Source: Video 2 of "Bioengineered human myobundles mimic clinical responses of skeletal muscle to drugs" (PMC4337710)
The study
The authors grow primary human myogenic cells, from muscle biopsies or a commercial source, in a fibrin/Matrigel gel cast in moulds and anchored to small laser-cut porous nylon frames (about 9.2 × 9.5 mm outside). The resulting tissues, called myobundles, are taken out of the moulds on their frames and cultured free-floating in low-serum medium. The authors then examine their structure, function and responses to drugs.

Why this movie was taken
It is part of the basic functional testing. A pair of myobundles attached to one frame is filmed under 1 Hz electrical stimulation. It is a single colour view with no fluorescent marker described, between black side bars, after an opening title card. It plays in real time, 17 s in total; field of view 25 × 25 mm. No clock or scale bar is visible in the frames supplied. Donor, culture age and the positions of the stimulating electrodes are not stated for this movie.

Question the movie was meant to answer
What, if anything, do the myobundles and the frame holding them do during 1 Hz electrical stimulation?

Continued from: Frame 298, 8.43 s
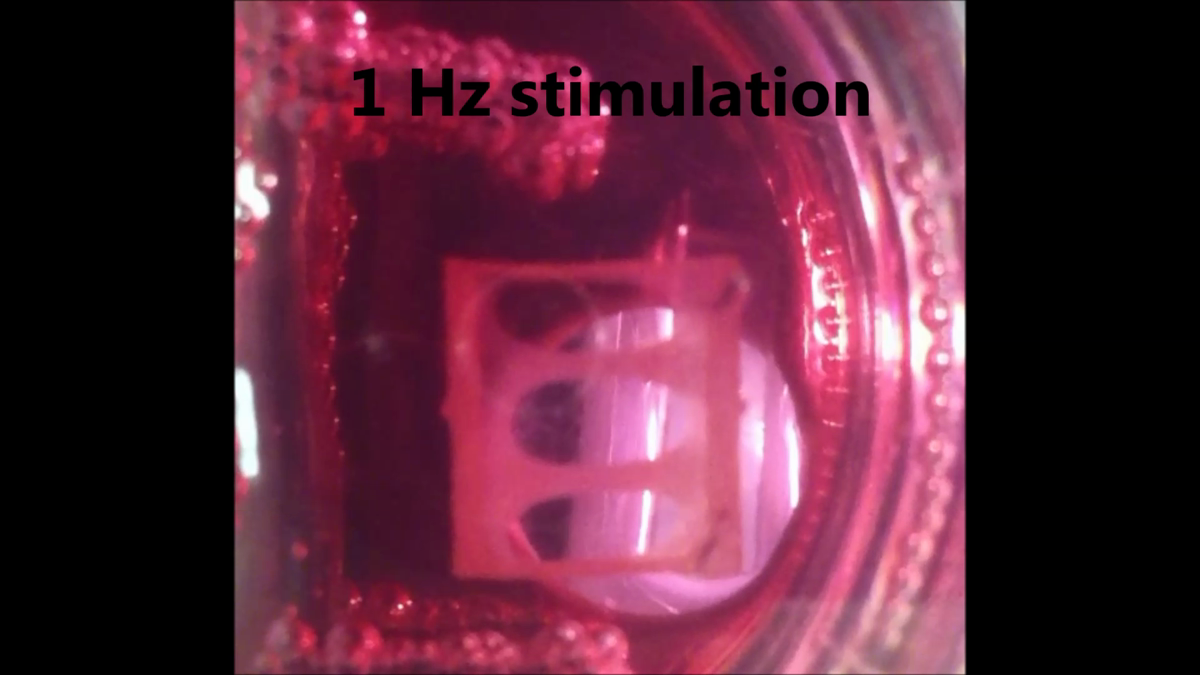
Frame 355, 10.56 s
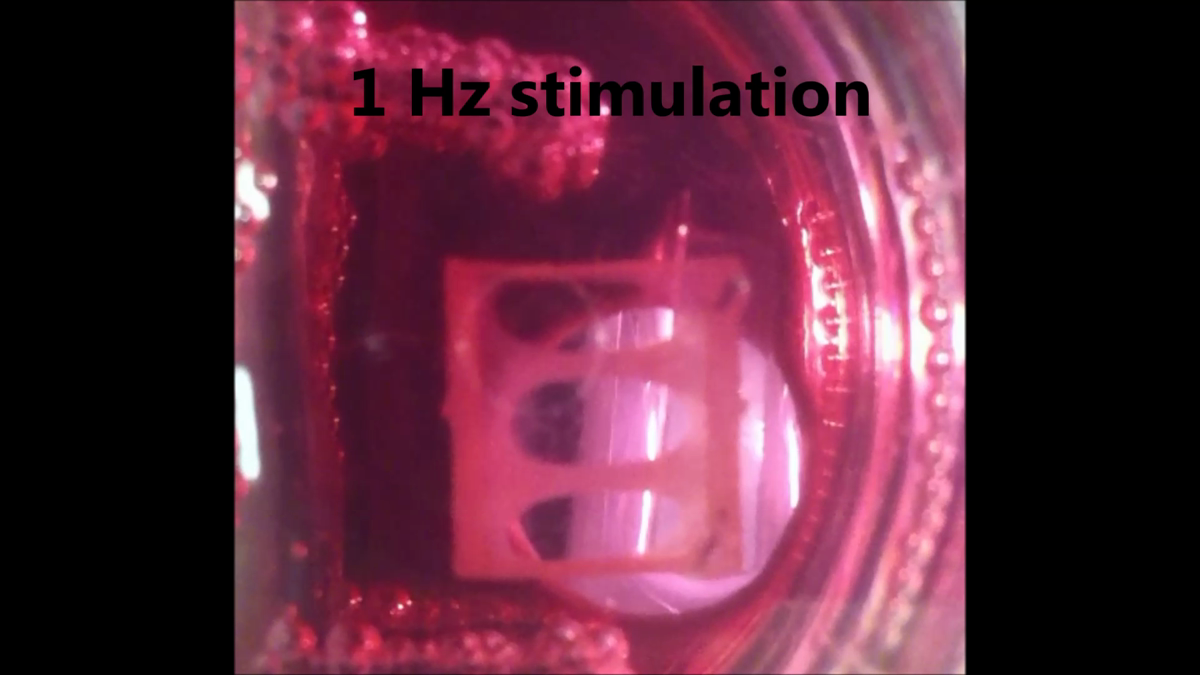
The myobundles twitch twice more at undiminished size, peaking at 8.87 and 10.00 s. Each time the same anchored side is drawn inward by about 0.6 mm at its lower end and 0.35 mm at its upper end, while the opposite side holds still and the straps stay straight. The skew recurs, so it belongs to this pair and frame.

The bundles are at rest at 8.76 s, just before one pull begins, and at 10.19 s they still hold about a quarter of the deflection, the tail of relaxation, before returning to rest by 10.56 s. Calcium is therefore probably cleared well before the next pulse, so force neither fuses nor builds into contracture.

Four pulls have now come at even steps of about 1.0 s in played time, none missed. Each pulse probably depolarises enough myotubes in the tissue to trigger a full twitch, and the equal size suggests that calcium stores refill between beats. Because the two bundles share one frame, their separate contributions remain hidden.

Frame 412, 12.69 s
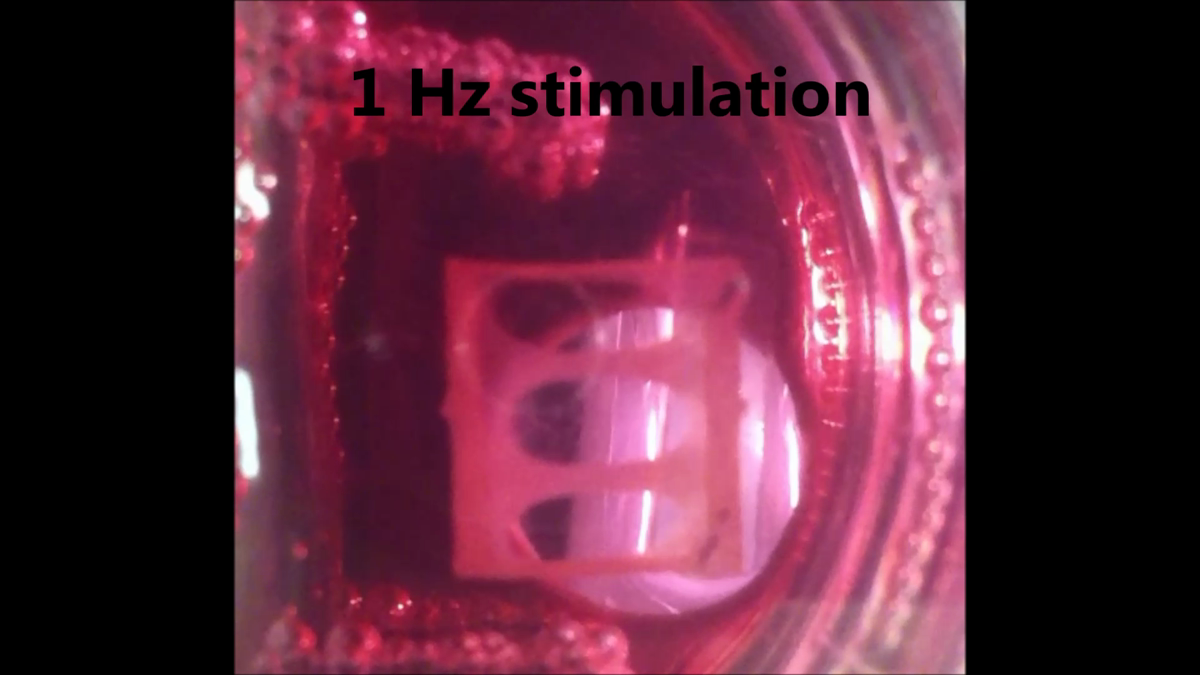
The myobundles keep contracting and moving their load at full strength. Peaks at 11.12 and 12.21 s again draw the same anchored side inward along the bundle axis, by about 0.6 mm at its lower end and 0.35 mm at its upper end, while the opposite side holds still. By 11.27 s the muscle is already releasing the nylon, and the side is back out by 11.61 and 12.69 s, probably through calcium uptake by SERCA and frame recoil. Unequal force and uneven stiffness remain indistinguishable as causes of the skew.

The six pulls so far follow one another at about 1.0 s in played time. Regularity alone would not prove pacing, since unpaced human myobundles in another film of this study also beat rhythmically, but those move roughly twice per second and less evenly. A steady rate equal to the stated 1 Hz therefore favours excitation by the pulses. The unchanged excursion gives no sign of weakening.

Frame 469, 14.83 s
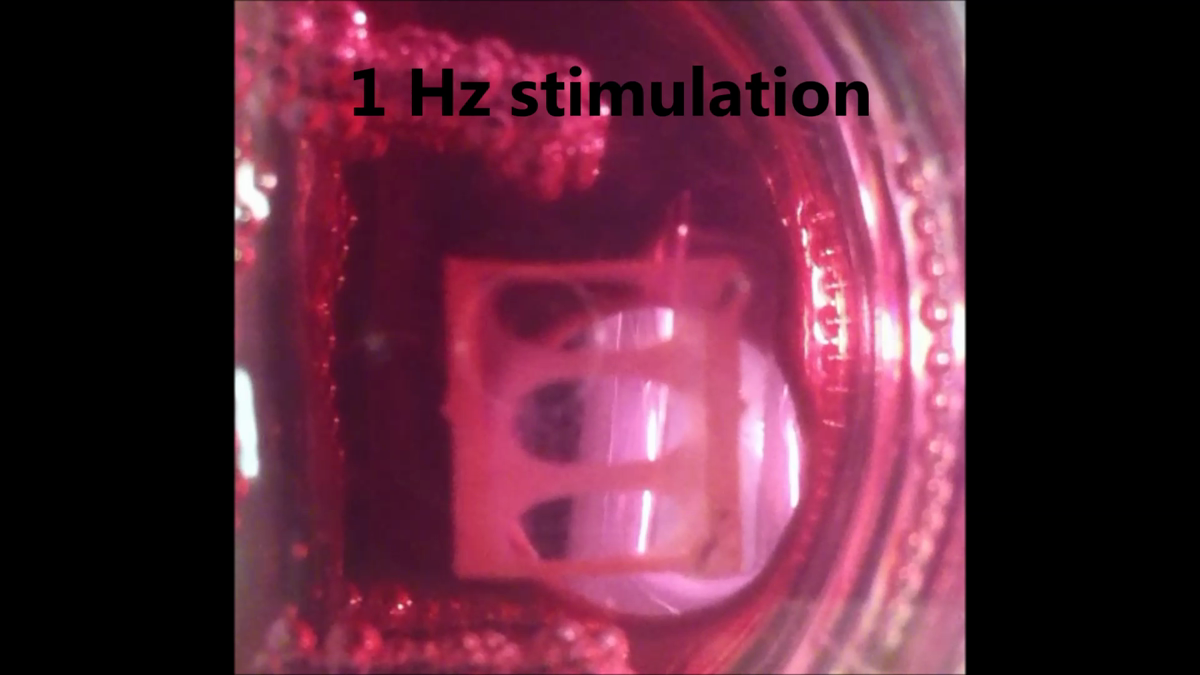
The myobundles still contract, release the nylon fully between pulls and show no sign of failing. At 13.37 and 14.49 s the same anchored side reaches its innermost position, nearly 0.6 mm in at its lower end and 0.35 mm at its upper end, while the opposite side does not move and both straps stay straight. It is out again by 13.78 and 14.83 s, so cross-bridge force decays well before the next pull and no contracture accumulates.

These pulls keep the spacing of about 1.0 s in played time, as 1 Hz pacing predicts. The deflection stays above half its peak for only about 0.2 s of each cycle, so the tissue is relaxed for most of the time and calcium handling has time to recover. The excursion is within about 5% of earlier ones, a difference close to the measurement limit, so fatigue is not evident. Shared timing still cannot show that both bundles contribute actively.

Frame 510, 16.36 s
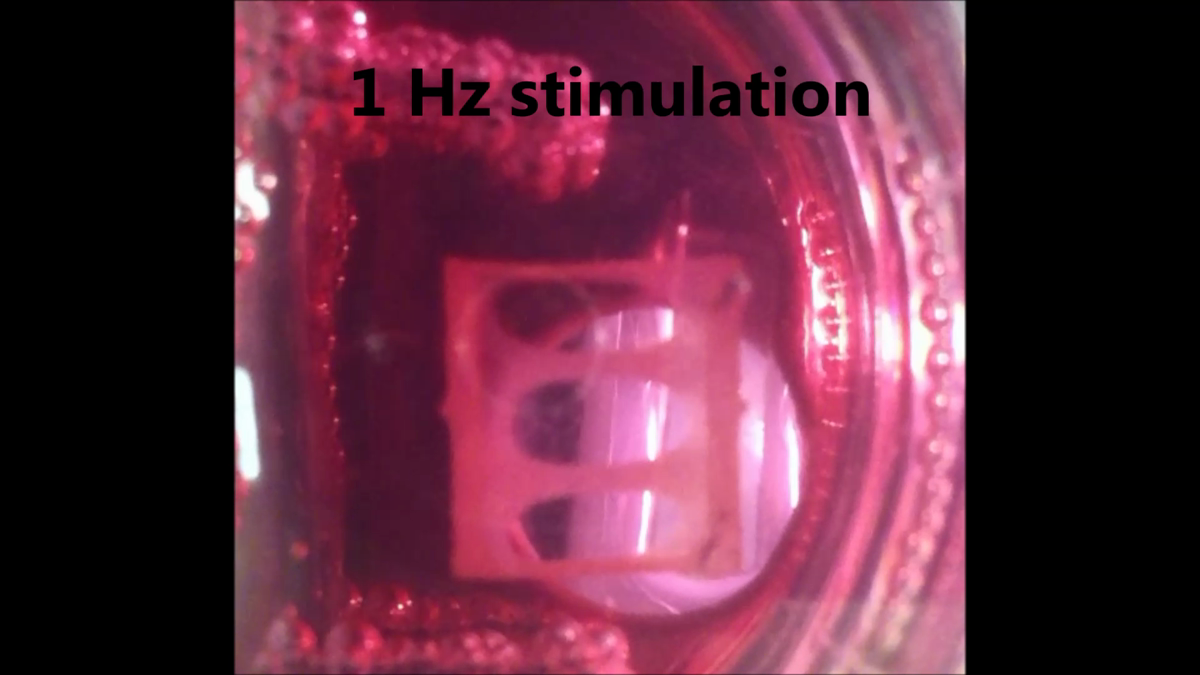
The myobundles give one more full twitch and return to rest, still bending their load about as strongly as in the first pull. The anchored side is out at 15.35 s, begins to move at about 15.46 s, peaks at 15.61 s with roughly 0.6 mm of travel at its lower end and 0.35 mm at its upper end, and is nearly back by 15.84 s, while the opposite side does not move.

Force therefore builds within about 0.1 s of played time and falls by half in roughly another 0.12 s. In other engineered human muscle, isometric twitches peak in about 75–107 ms and half-relax in about 100–146 ms (PMC9745484), so this time course is typical. Calcium release followed by SERCA uptake, with nylon recoil, probably sets it.

The pull falls where a 1 Hz rhythm predicts. The steady amplitude argues against fatigue over these few twitches. From 15.95 to 16.36 s the muscle stays relaxed with its straps straight. Any outward shift by 16.36 s is under 0.1 mm, too small to interpret.

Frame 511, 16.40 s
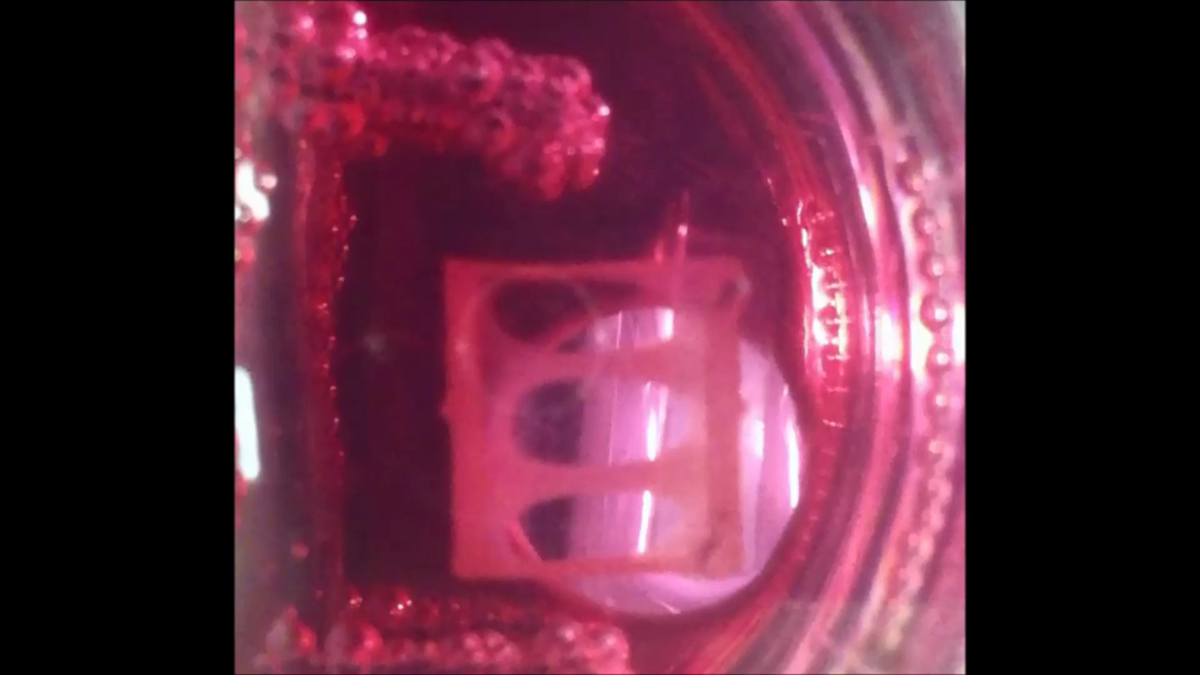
The myobundles remain relaxed at resting length over these 40 ms: both straps are straight, and the anchored side that was last pulled in at 15.61 s stays out, with no measurable movement. Rest is expected here whether or not pulses continue, because only about 0.7 s of played time has passed since that pull, and a 1 Hz rhythm puts the next peak near 16.7 s on the labels.

The "1 Hz stimulation" caption has disappeared, which may mean that pacing has ended, though it could simply be an editing cut. If pulses have stopped, the absence of a twitch near 16.7 s would support the idea that each contraction needs an imposed depolarisation. A pull at that time would instead mean either that pulses continue or that the myotubes contract spontaneously. With only about half a second of movie left, one missing twitch would be weak evidence.

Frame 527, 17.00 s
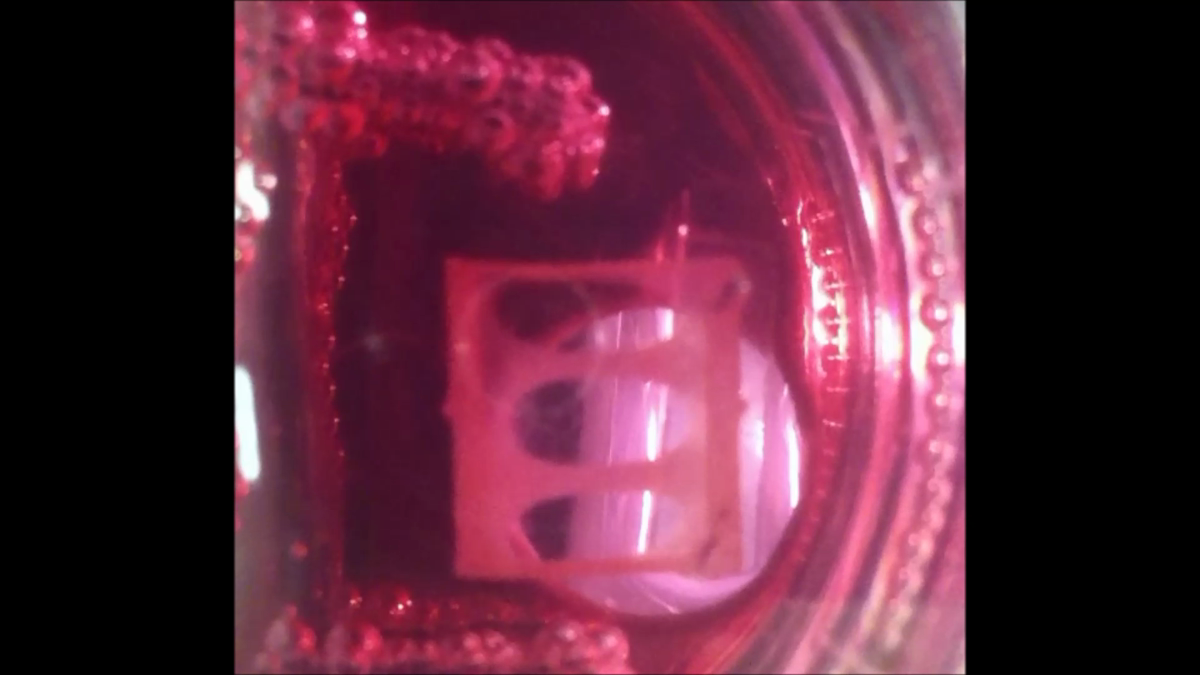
The myobundles twitch once more, with fast shortening followed by slower release. They hold rest through 16.59 s. By 16.70 s they have drawn the same anchored side inward by about 0.55 mm at its lower end and 0.35 mm at its upper end, so force loads the nylon within about 0.1 s. About 60% of the lower-end pull remains at 16.81 s, about 40% at 16.89 s and roughly one seventh at 17.00 s, so the film ends as relaxation is finishing.

The asymmetry fits calcium released quickly throughout the myotubes, then cleared more slowly by SERCA as cross-bridges detach, with frame recoil and medium drag also shaping the return.

The pull comes about 1.0 s of played time after the last, on the existing rhythm and at similar size. The missing caption was therefore probably an editing cut, not the end of pacing. Without an unpaced control of this pair, spontaneous rhythmic activity is unlikely but not excluded.

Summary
Two human myobundles span a nylon frame. In competent engineered muscle, a field pulse replaces the motor nerve: it depolarises the myotubes, calcium release lets myosin pull on actin, and SERCA then clears the calcium. None of these molecular steps is visible here, only their likely mechanical result.

Title cards hide the tissue until 6.29 s, when both bundles appear straight and taut. They then twitch ten times, drawing one anchored side of the frame inward with peaks at 6.59, 7.75, 8.87, 10.00, 11.12, 12.21, 13.37, 14.49, 15.61 and 16.70 s, none missed. Every pull reaches nearly the same size, about 0.55–0.6 mm at the lower end of the moving side and 0.35 mm at its upper end. Each peaks within about 0.1 s, falls by half within about 0.12–0.17 s and is nearly released by about 0.33 s. The frame returns to rest between pulls, without contracture or evident fatigue; the clip ends in the tail of the last relaxation.

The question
The myobundles twitch once per second and move their load: they repeatedly draw one anchored side inward along the bundle axis, and it springs back between pulls. Straight bundles during the pulls (for example 6.59, 15.61 and 16.70 s) support active shortening, and the returns at 7.00 and 15.95 s show release. That part is answered clearly.

The time labels run about 12% long; at the film's playing rate, successive pulls are 1.0 s apart to within about one frame, matching the stated 1 Hz. Dependence on stimulation is therefore well supported but not proved, because the pulses are not marked and this pair is never shown unpaced. In the study's film of spontaneous contraction, other myobundles move roughly twice per second and less evenly. Force is uncalibrated, and each bundle's contribution cannot be separated.

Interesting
1. Shortening is faster than release in every twitch. Calcium clearance or cross-bridge detachment may limit relaxation, though nylon recoil and drag also shape it. The times resemble isometric twitches of other engineered human muscle (about 75–107 ms to peak, 100–146 ms to half-relaxation; PMC9745484). I am fairly sure of the asymmetry, but unsure of its cause. Test: record calcium and isometric force together, with and without partial SERCA inhibition.

2. Only one anchored side moves, and its lower end travels about 1.6 times as far as its upper end. The lower bundle may be stronger, or the frame may yield unevenly or be restrained. The skew is clear and its cause is open. Test: flip the frame, measure its stiffness, then cut or silence one bundle at a time.

3. The frame probably folds or tips out of the plane of view: the moving side's outer edge shifts while its inner lower corner hardly does, and the bars parallel to the bundles show little bowing. If so, travel seen from above is only a rough readout of shortening. Test: film from the side as well. To prove pacing, log the pulses, vary the rate, stop stimulation, and block sodium channels with tetrodotoxin, which should abolish twitches that need action potentials.

